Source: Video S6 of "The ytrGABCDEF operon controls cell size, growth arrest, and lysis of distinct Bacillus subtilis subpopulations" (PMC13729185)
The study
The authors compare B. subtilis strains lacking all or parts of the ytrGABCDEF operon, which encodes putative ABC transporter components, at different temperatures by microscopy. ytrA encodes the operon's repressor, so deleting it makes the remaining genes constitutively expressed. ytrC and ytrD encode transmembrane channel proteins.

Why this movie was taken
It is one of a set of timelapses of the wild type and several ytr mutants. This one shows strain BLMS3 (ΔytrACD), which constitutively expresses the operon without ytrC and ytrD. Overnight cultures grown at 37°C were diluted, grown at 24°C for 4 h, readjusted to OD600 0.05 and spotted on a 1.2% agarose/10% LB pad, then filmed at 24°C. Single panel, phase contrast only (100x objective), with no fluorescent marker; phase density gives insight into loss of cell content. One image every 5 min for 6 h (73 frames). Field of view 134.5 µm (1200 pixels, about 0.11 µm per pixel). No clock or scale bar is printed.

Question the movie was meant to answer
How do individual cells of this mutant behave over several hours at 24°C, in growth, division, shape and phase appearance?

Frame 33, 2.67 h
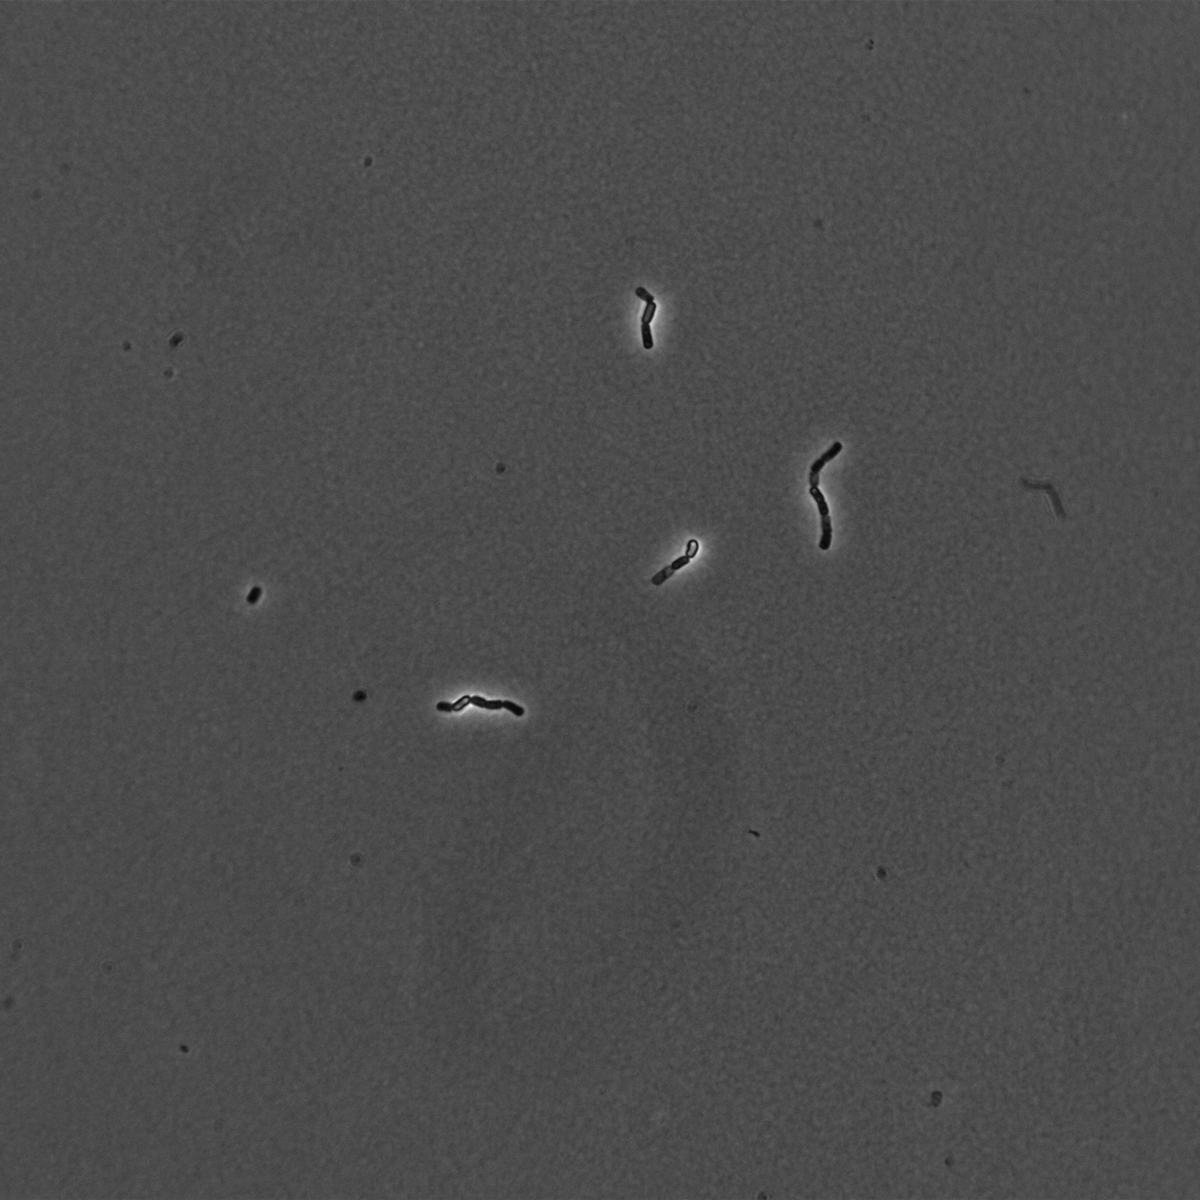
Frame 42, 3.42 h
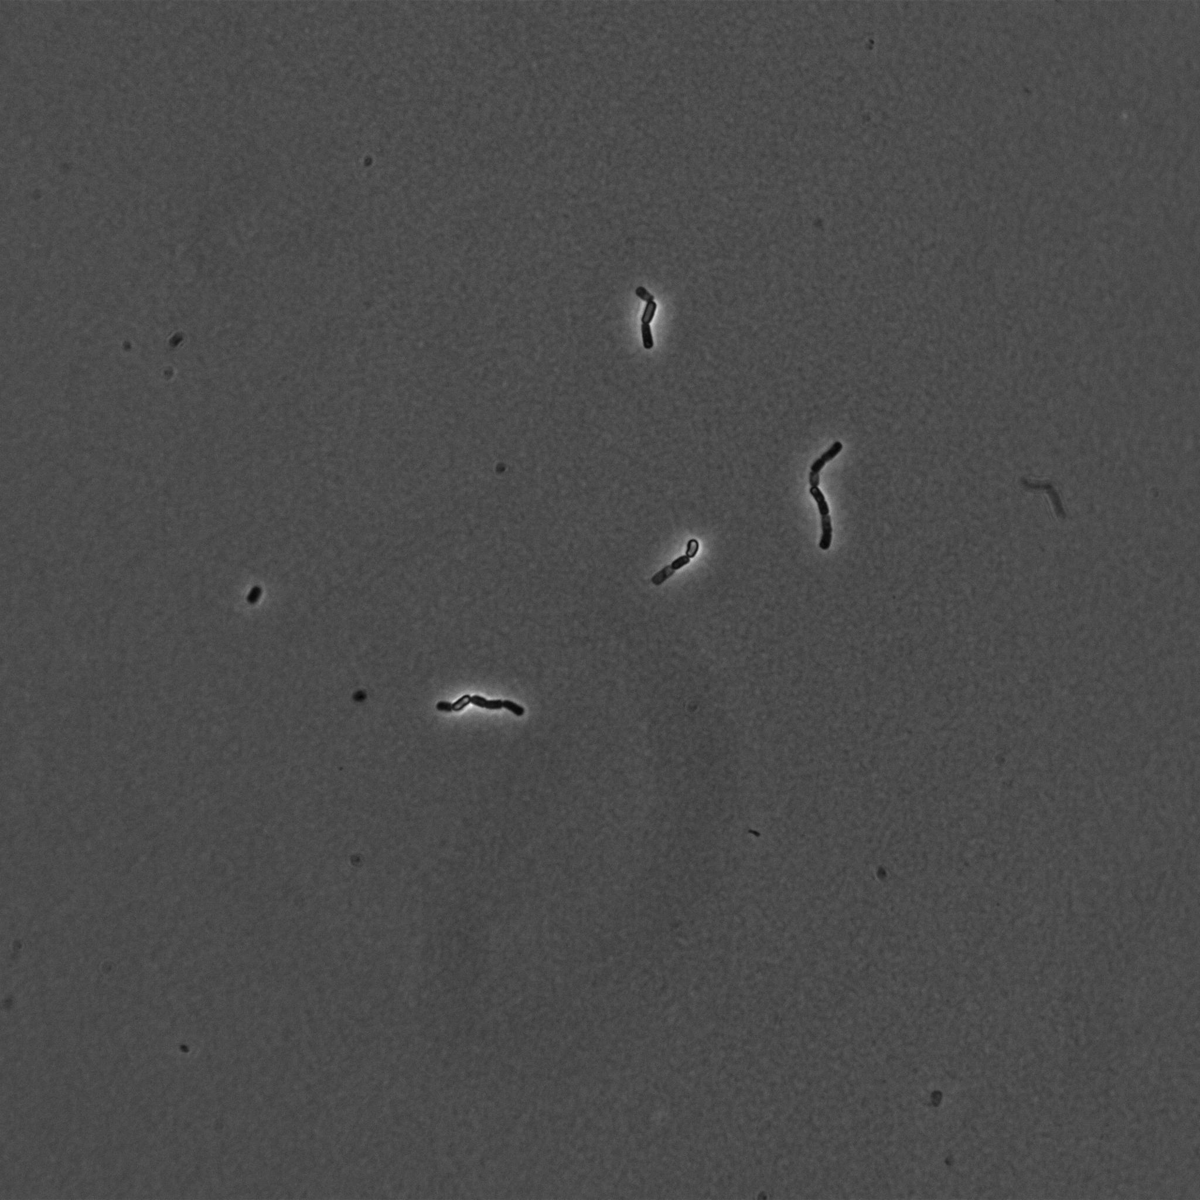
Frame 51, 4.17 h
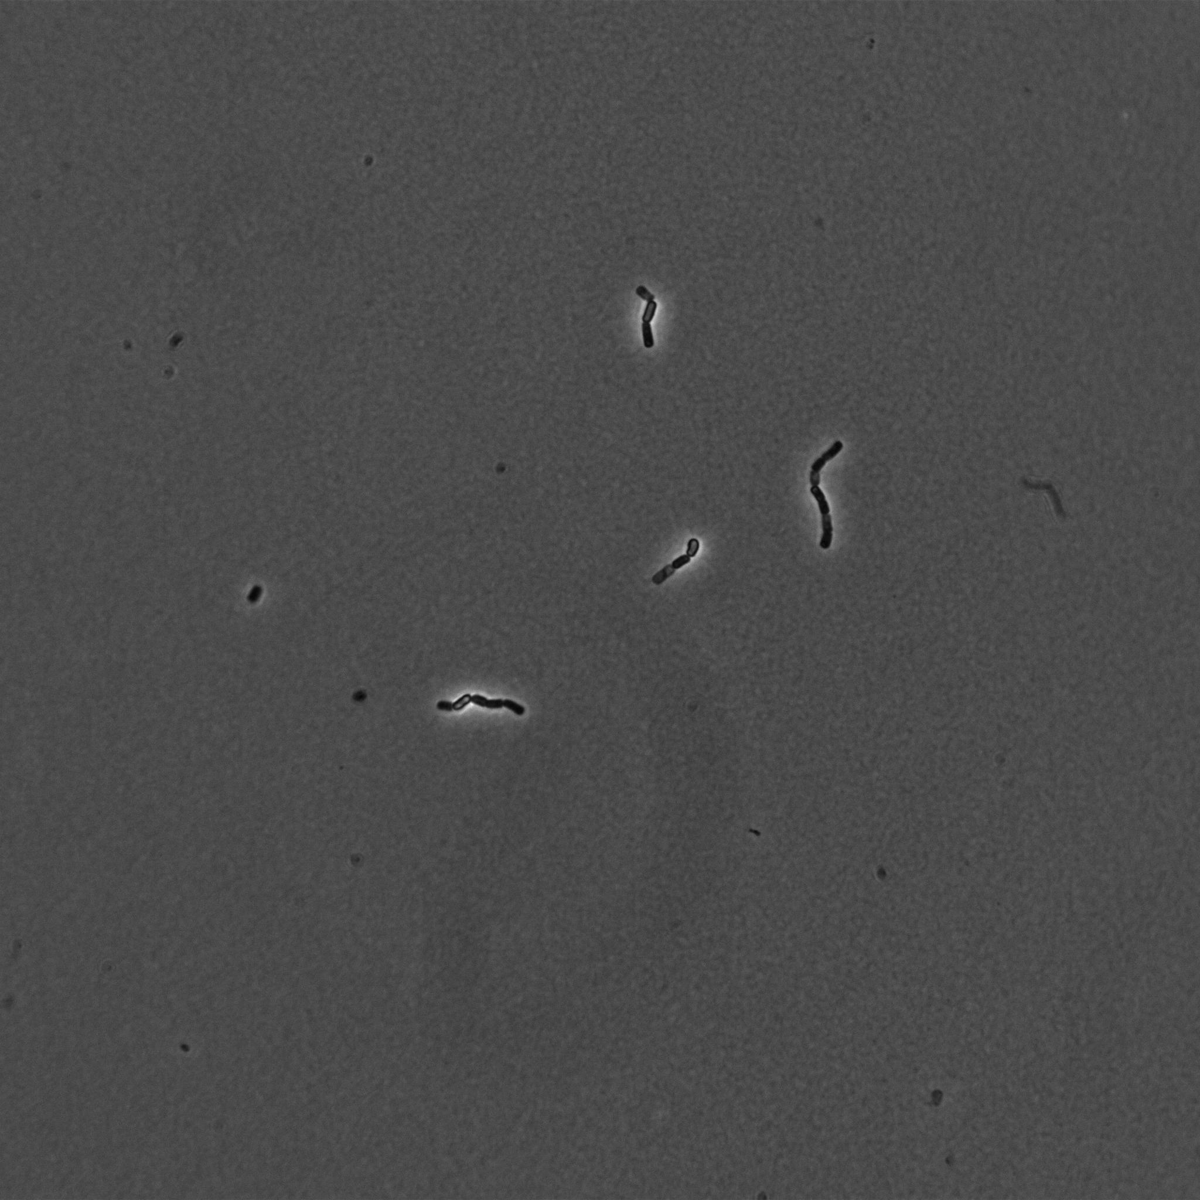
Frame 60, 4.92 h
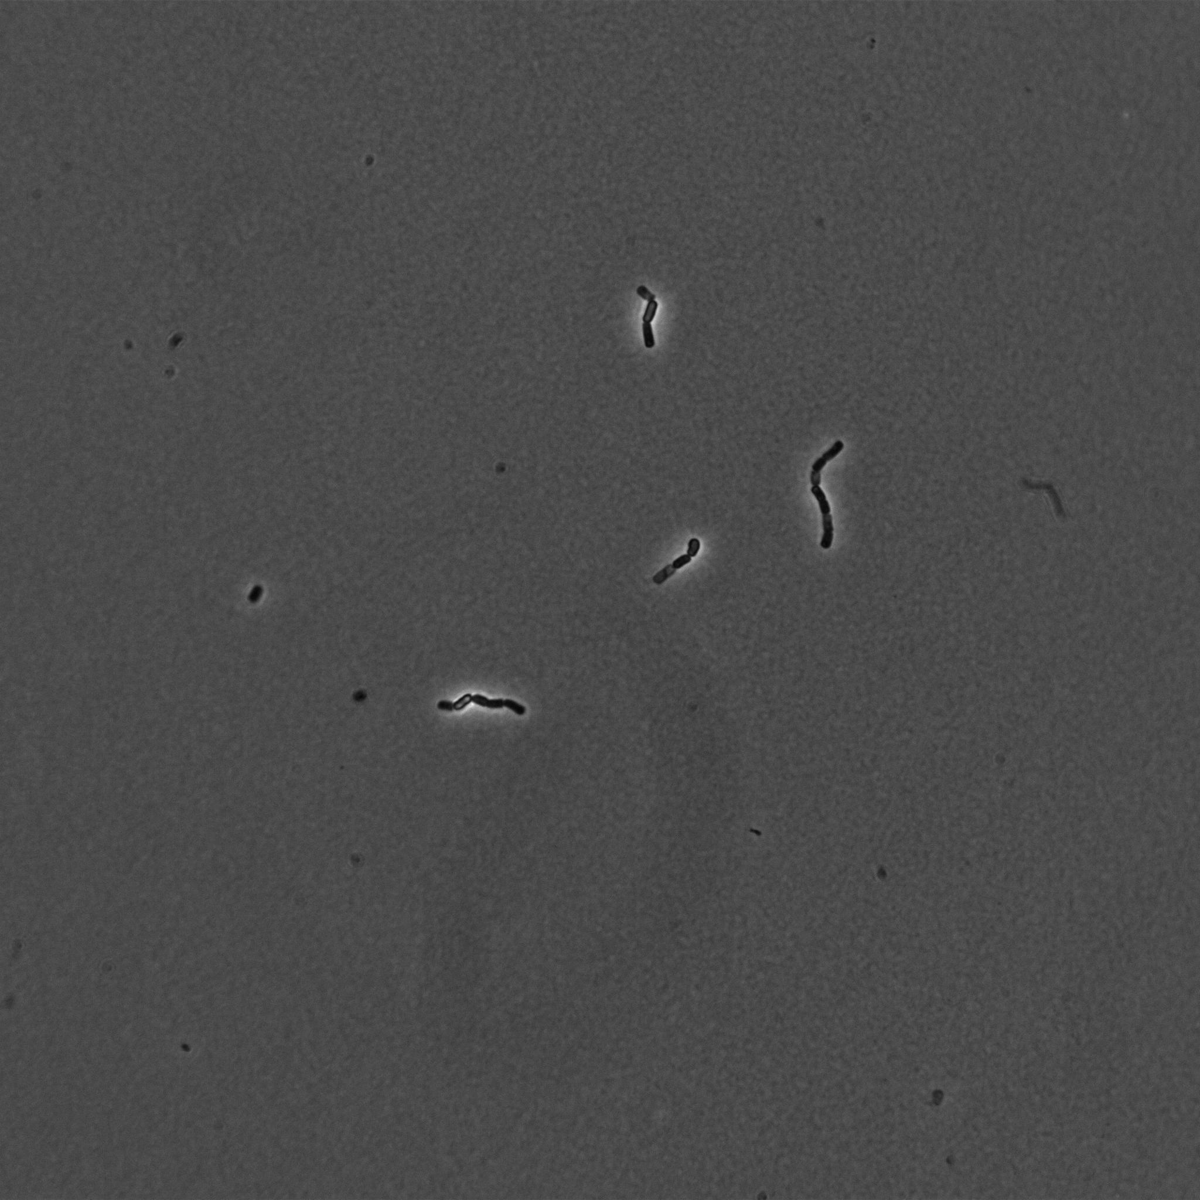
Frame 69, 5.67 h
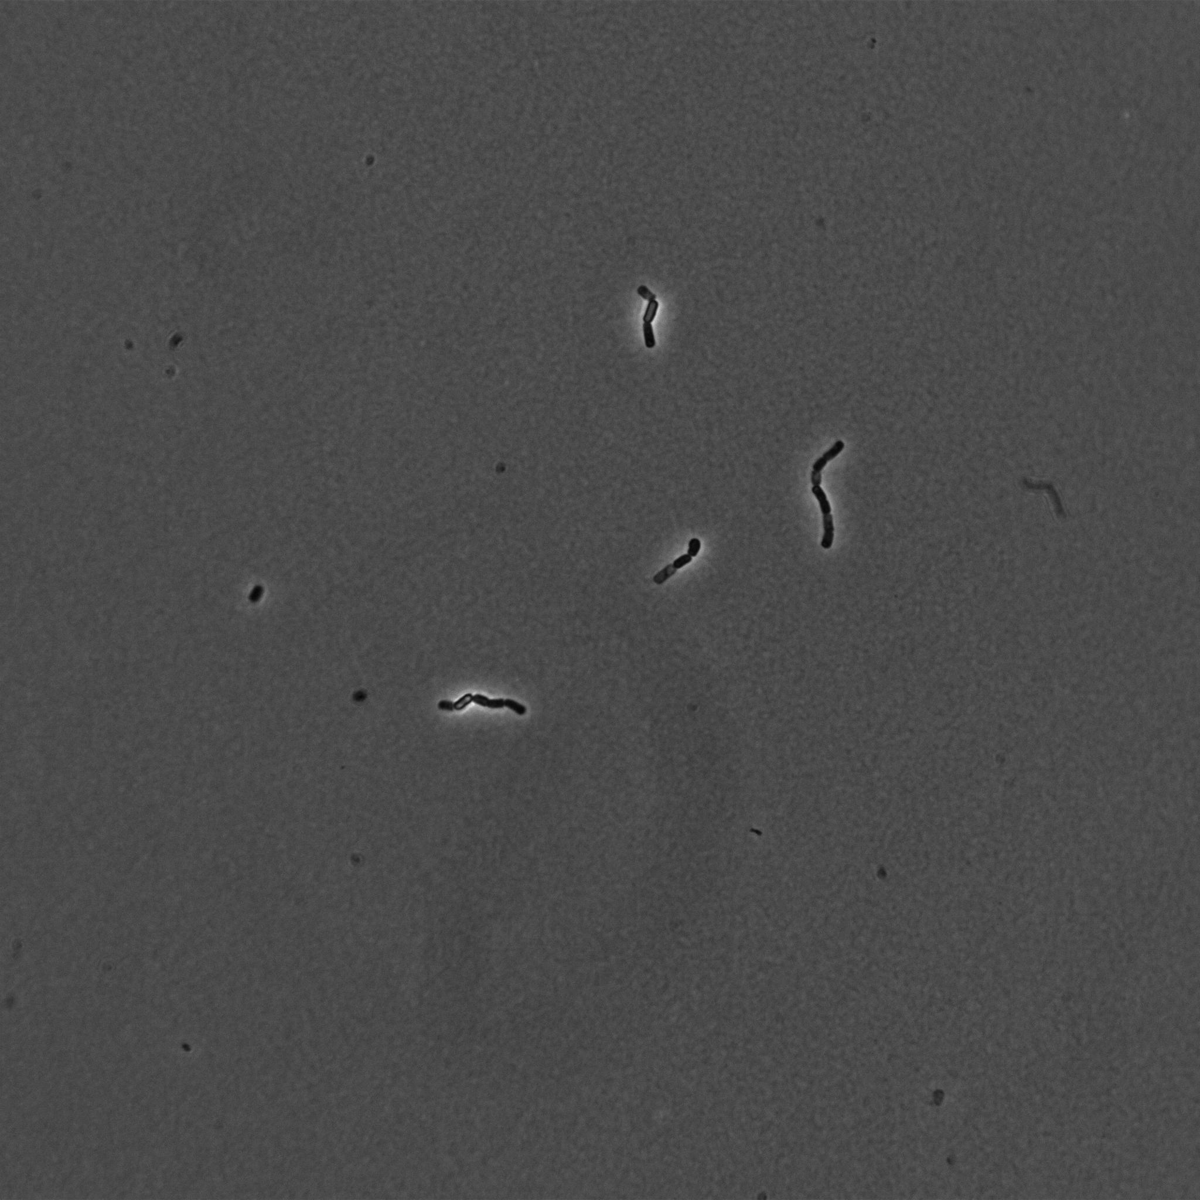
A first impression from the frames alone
A bright-centred swollen cell turns uniformly phase-dark over hours without bursting, growing or emptying. Frames: the interior goes from brighter than the medium, through the medium's level, to as dark as or slightly darker than its dense neighbour. The change runs in one direction from about 2.5 h, is fastest at about 5.00-5.25 h, and is then stable. The outline persists and is marginally wider at the end, and the cell neither elongates nor divides. Established knowledge: lysis makes cells pale, and strongly retarding objects can reverse phase contrast. Inference: an over-dense or thick cell slowly took up water or lost small solutes behind a partly intact membrane, reaching ordinary phase density. This is a third fate beside stable dense cells and sudden emptying, and it could be slow osmotic re-equilibration or the start of recovery. Settling flatter on the pad remains possible.

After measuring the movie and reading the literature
One bright-centred mutant cell slowly turns dark
In one film of a Bacillus mutant, a swollen cell whose inside looked brighter than its surroundings darkened over about three hours while nearly keeping its outline, which could mean that a very dense cell slowly lost material, although no test of that cause was possible.

The cause of this change could not be tested: there is no z-stack, mass measurement or stain, and the event is one cell. What is seen is solid. In a sparse, barely growing field of delta-ytrACD cells, the swollen end cell of the short slanted chain has a centre about twice as bright as background until about 2.3 h. It then falls in 43 of 44 steps, crosses background near frame 53, drops fastest between frames 61 and 62 and levels off near black. Width rises by about 9%, area by 9-12%, and it does not divide.

Of four bright-centred cells at frame 8, one converts fully, one loses a small bright tip and two stay light inside; the left-chain cell remains at about 1.7 times background to the end. With steady background and halos, this argues against a field-wide focus or lamp change. My first control points in a check turned out to sit mainly on halos, so a check carries this comparison. Against a purely biological reading, the cell's brightness jumped at a refocusing step (frame 6-7), and focus on the neighbouring chain softened late in the film.

Emptying normally makes cells pale, as the paper's Fig. S11 shows. Phase contrast, however, reverses for very dense or thick objects. A simple model gives a crisp dark rim, bright centre and strong halo for such an object and passes through the observed order as density falls. The cell would then be losing optical density, in line with its shrinking halo.

The first reader proposed water uptake or loss of small solutes. Water alone conserves dry mass, so the outline must swell: in the model the measured 10% leaves the centre brighter than background, and about 50% is needed. Loss of roughly half or more of the dry mass fits better, a slow leak and not clearly a third fate. These are model inferences with assumed settings, and the starting density they imply is surprisingly high. A raised or tilted end cell that settled is the main rival: a dense cell 2 um out of focus reaches 1.92 times background in the model, close to the observed 2.1, although the real rim is crisp and fixed.

No full conversion was found in five other movies. The source paper describes slow lysis of non-growing cells but, in what I read and the two supplementary figures I opened, not this transition. It is a real single case, probably a variant of reported lysis. Quantitative phase z-stacks with a cytoplasmic reporter would settle it.

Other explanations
(1) Tilted, raised or locally defocused end cell that settled: about 28%. For: it is an end cell; brightness responds to focus (frame 6-7); the focus measure falls late; modelled defocus of a dense cell (index excess 0.10) at 2 um reaches 1.92 times background, near the observed 2.1. Against: moderate cells reach only 1.24-1.57; the modelled defocused rims shown are blurred and low in contrast (index excess 0.03 only) while the real rim is crisp and fixed; the left-chain cell stays bright in the same frames; area barely grows. Not excluded. (2) Water uptake or osmotic re-equilibration without mass loss, as the first reader preferred: about 15%. Against: needs about five times the measured area change in the model; possible if it thickened in height or the model is off. (3) Spore-like body germinating: about 5%. For: high apparent index. Against: about 1.2 x 2.1 um, in a vegetative chain, hours long, no outgrowth. (4) Field-wide focus, illumination or display change alone: about 2%; background, halos, the pale tail and the left-chain cell are steady. (5) Start of recovery: no growth or division by 6 h; no support.

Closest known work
Nearest, opened: PMC13729185 (source). Same operon and strain set, non-growing cells slowly losing phase density; its examples go dark to pale. What is left as new is one cell going bright to dark. PMC13729164 (companion YtrG paper, passages opened): small-cell and lysis phenotypes; the passages returned say nothing of bright-centred cells. Title and abstract opening only, not opened: PMC9437589 (B. subtilis envelope growth and cytoplasmic density; growing cells), PMC4729933 (prodigiosin-induced autolysins and leakage; population lysis within 2 h), PMC5661016 and PMC3772816 (single-spore germination by DIC and Raman; spores, not vegetative cells). Searches: checks. They found no matching report, which is weak evidence of absence.

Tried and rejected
Early brightening before frame 8 as biology: rejected, a one-frame refocus-like jump. Pale bent object at right as a dead cell: fixed optics dirt, same place in other movies. A check points top_mid, left_b1 and right_tip as interior controls: withdrawn, mainly halo; a check used instead. First model run printed nothing, repeated smaller. Checks partly or wholly missed the cells. Length measurement failed. Hole counts in other movies include unvalidated gaps between cells and were not used as cell counts.

